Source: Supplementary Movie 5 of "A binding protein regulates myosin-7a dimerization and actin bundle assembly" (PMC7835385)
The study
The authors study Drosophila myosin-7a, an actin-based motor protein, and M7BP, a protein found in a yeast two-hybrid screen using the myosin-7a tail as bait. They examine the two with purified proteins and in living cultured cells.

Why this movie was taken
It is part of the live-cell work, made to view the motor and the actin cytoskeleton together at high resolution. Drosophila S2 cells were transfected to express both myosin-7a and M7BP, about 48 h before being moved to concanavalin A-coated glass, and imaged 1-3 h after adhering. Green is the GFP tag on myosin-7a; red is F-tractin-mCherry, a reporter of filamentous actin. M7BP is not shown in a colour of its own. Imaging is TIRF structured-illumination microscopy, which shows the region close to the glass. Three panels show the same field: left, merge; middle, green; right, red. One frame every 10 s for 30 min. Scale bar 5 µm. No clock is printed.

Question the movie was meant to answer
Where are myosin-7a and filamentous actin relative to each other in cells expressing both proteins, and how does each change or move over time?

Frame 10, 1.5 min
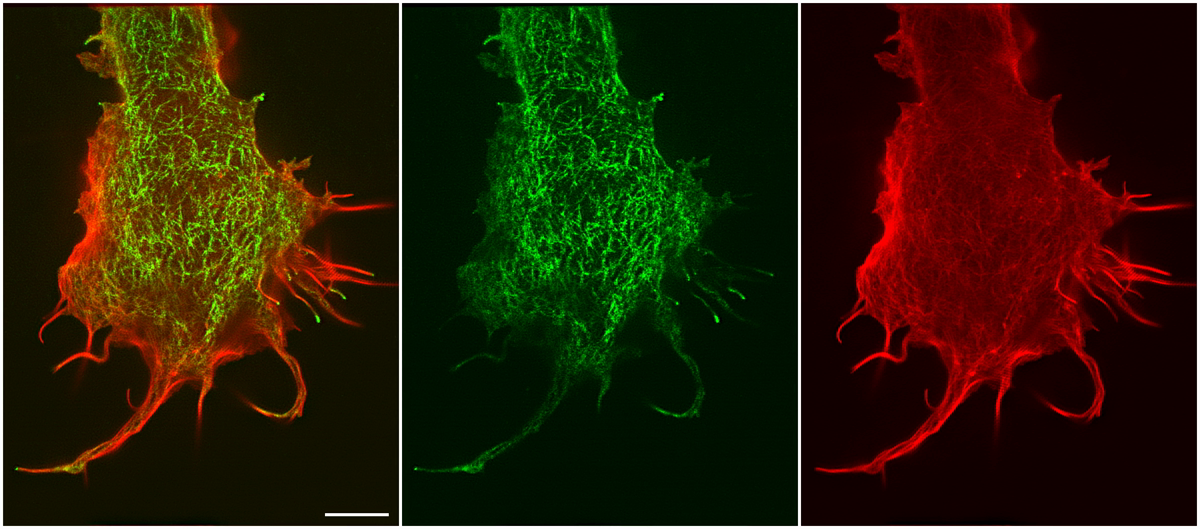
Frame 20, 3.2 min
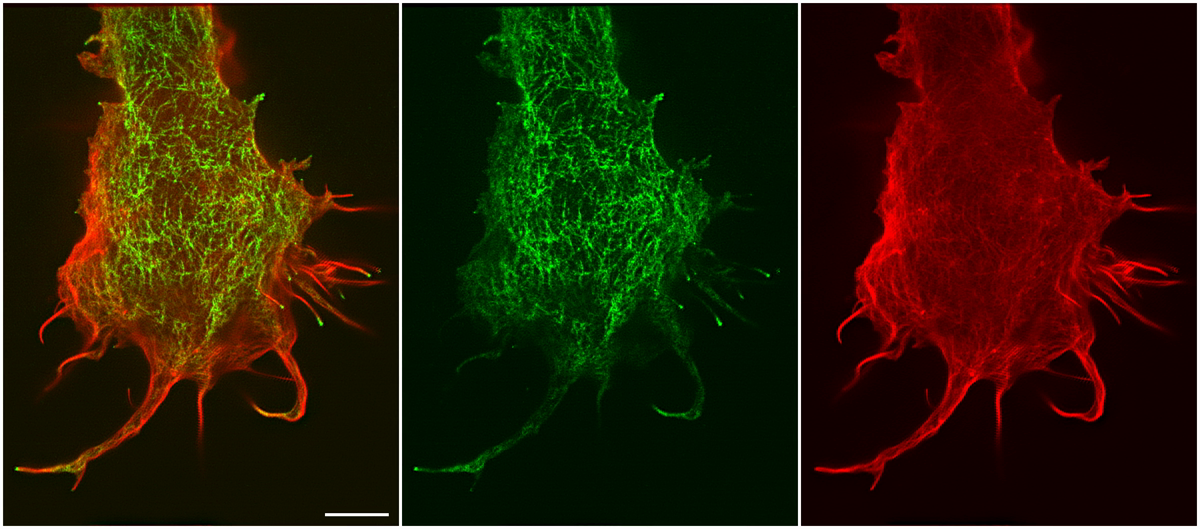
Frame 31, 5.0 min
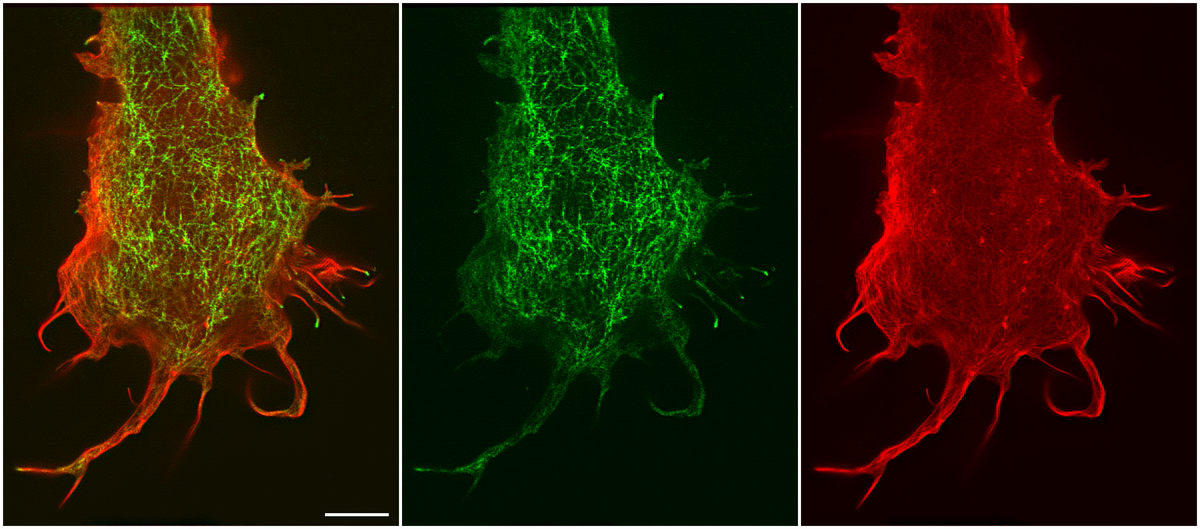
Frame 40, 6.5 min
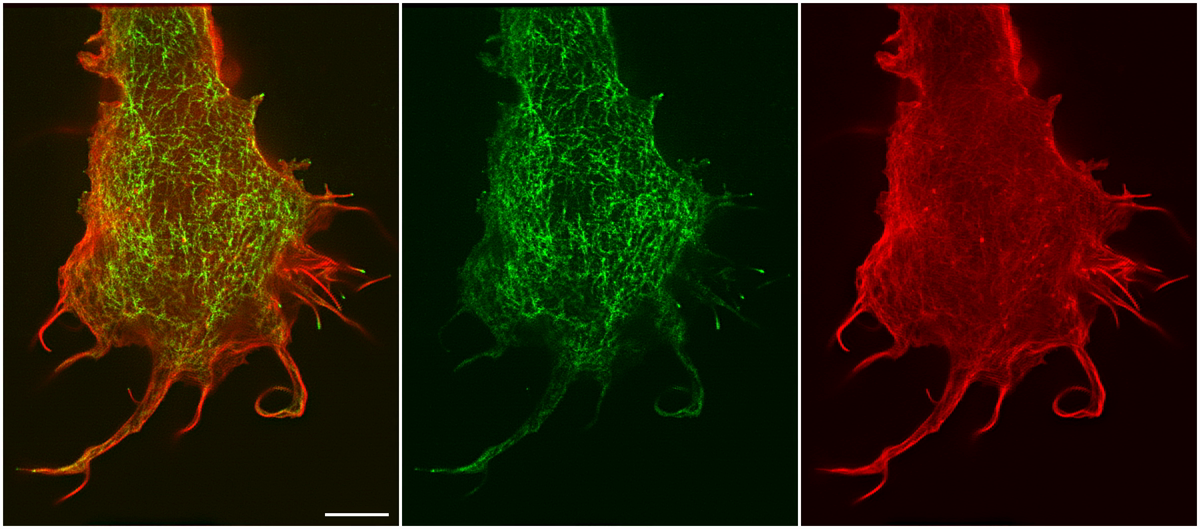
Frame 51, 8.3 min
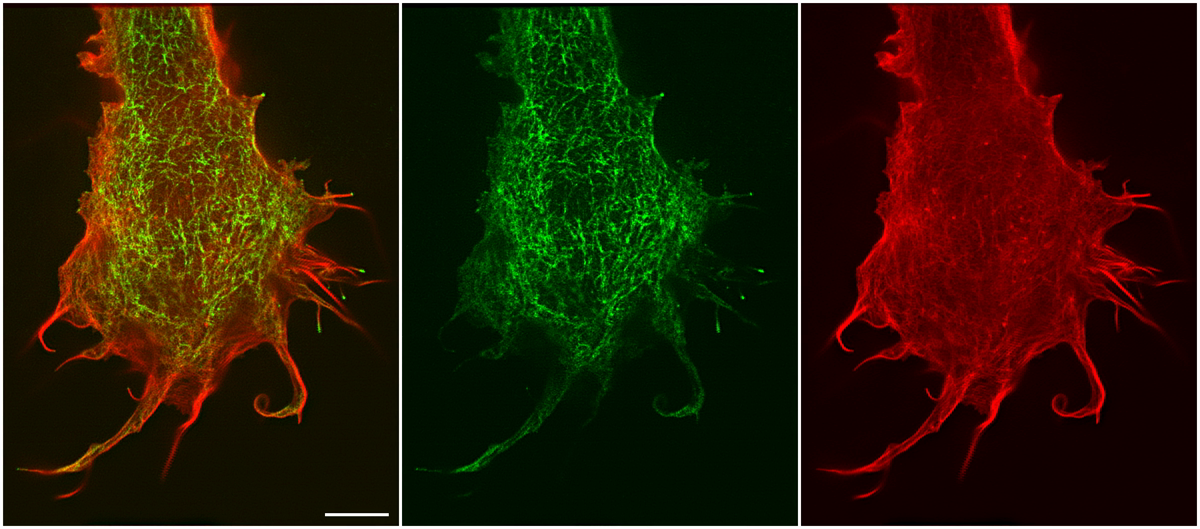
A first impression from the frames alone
Filopodia grow for minutes without a visible motor cap, and capping can come later. The side branch starts near 0.8 min, reaches about 4 µm by 5.0 min with only faint motor, and gains a clear cap at 15-16 min. The thin filopodium extends 2.5-3 µm in under a minute uncapped. The movie legend's idea that the motor complex drives extension would predict motor at growing tips. Here growth may depend on formin or Ena assembly, with motor accumulation as a consequence of a mature bundle. Faint caps or raised tips remain possible.

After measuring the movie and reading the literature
Filopodium tips growing with little visible motor
In one fly cell overproducing a slow motor protein and its partner, one of three finger-like protrusions followed closely grew with almost no motor at its tip and another grew with only a dim spot, but the main example first reported carried a motor spot early and lost it from view mostly when its tip lifted off the glass.

The first reader proposed that filopodia in this cell grow for minutes without a motor cap and are capped later, making the motor a consequence of a mature bundle. Tests that would settle this (3D imaging, motor removal, a second cell with actin) are not in the paper's movies. Of three growing protrusions I followed in one cell, none shows the full claim.

The lead example fails. The side branch buds from a motor-rich corner, and when its tip lies sharply against the glass a green point is present: at 2.5-3.8 min (11-43 grey levels, noise about 0.5) and at 7.2-7.8 min (up to 77). It fades and returns with the actin signal at the tip, as expected in TIRF-SIM when a tip lifts. What remains is a real brightening from about 14 min, to 105-146, without net elongation.

The thin filopodium holds better. It leaves a lamella with diffuse motor and advances at about 52 nm/s. In its single well-focused growth frame, green is 2.3 (blank maximum 1.4) against 18 on the side branch at equal actin signal. A hooked filopodium not listed by the first reader lengthens from 1 to 3 µm over 5 min in two bursts, in focus, with a dim tip (1-9), then stalls and gains a small cap of 17-20. Against the claim, it then grows again with that cap, and its early tip is dim, not empty. A nearly static neighbour gains a tenfold brighter cap. Near-empty in-focus tips are rare, 0-5% of endpoints. Advancing tips are dimmer than static ones on average, but 6 of 22 advancing events carry strong caps and 6 of 22 are near empty, half of them at the hook.

Seen, then, is growth with little tip motor in two filopodia and cap brightening on slow bundles. The cause is untested. The motor's speed, 7.7 nm/s in vitro, is too slow for the thin tip but not for the hook (10-16 nm/s). Faint motor, or motor acting only at initiation, remains possible.

The paper already notes rising tip intensity on a stable bundle (Fig. 6D) and less myosin on new edge actin (Fig. 6C). Its controls show more cells with filopodia when the complex is present, about 25% against 4%, so the motor does promote filopodia overall. Actin preceding myosin X, slower tips with more Myo10, myosin-independent filopodia and the TIRF-plane caveat are known. This is a modest, one-cell qualification of the legend's word "drive".

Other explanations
1. Raised tip / shallow TIRF field hides missing caps. For: explains most of Case 1 and cannot be excluded in frames 15-18 of Case 2. Against: hook, and frame 19 of the thin filopodium, are bright in red and dim in green. As explanation of everything: 0.25. 
2. Faint motor drives growth. For: hook tip carries 1-9 grey levels, thin tip 2.3 v blank max 1.4; hook speed is within motor range. Against: thin tip is faster than the motor. 0.4 as a partial cause. 
3. Motor acts at initiation, then is left behind. For: side branch buds from a motor-rich corner. Against: thin filopodium arises from a lamella with diffuse weak green. 0.3. 
4. Apparent growth is bending, swing or edge retreat. For: hook curls, thin filopodium swings. Against: hook contour lengthens past a fixed row. 0.2 for the thin filopodium, lower for the hook. 
5. SIM or motion artefact weakens moving puncta. For: fringed double images at frames 20-22. Against: the hook is slow. 0.1. 
6. Unlabelled native myosin-7a. Paper reports it near background in S2 cells. 0.03.

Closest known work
Nearest: PMC5651867 (opened, passages): myosin X in COS7; actin accumulates at the base before myosin X, which then clusters, starts and rides the filopodium. Same: actin precedes motor. Differs: motor present at extension. 
PMC11527427 (opened, passages): Myo10 puncta (median 160 molecules) start elongation; speed falls as motor number rises. Same: fuller tips slower. Differs: no uncapped growth in the passages read. 
PMC10801316 (opened, passages): MYO3A and chimeras; extension speed correlates with motor speed; authors note TIRF-plane variability hides tip accumulation in some extensions; HeLa cells make filopodia independently of myosin transfection. Same: focus caveat and myosin-independent filopodia. Differs: other motors. 
PMC5626553 (opened, passages): only a subset of growth-cone filopodia extend with ENA/VASP tip signal. Differs: not a motor. 
PMC8352590 (opened, passages): DdMyo7 recruitment needs VASP-dependent actin assembly, but DdMyo7 is required for filopodia. 
Left as new: dim or near-uncapped growth of two filopodia within one myosin-7a-M7BP cell, a small example of a known kind.

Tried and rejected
Late-cap reading of Case 1: rejected, cap plain at frames 16-24 and 44-49. Speed race as a general explanation: rejected, it fits one event and not the hook (10-16 nm/s). Cap size as a clock of bundle age: dropped, the hook grew again with a cap present. Automatic side-branch length and box-2 tip position: unreliable, qualitative only. Population test: direction fits, but 9-22 events, mostly single links, with strongly capped advancing tips; not used as proof. Search for S2 filopodia with Ena or formin: nothing directly comparable.

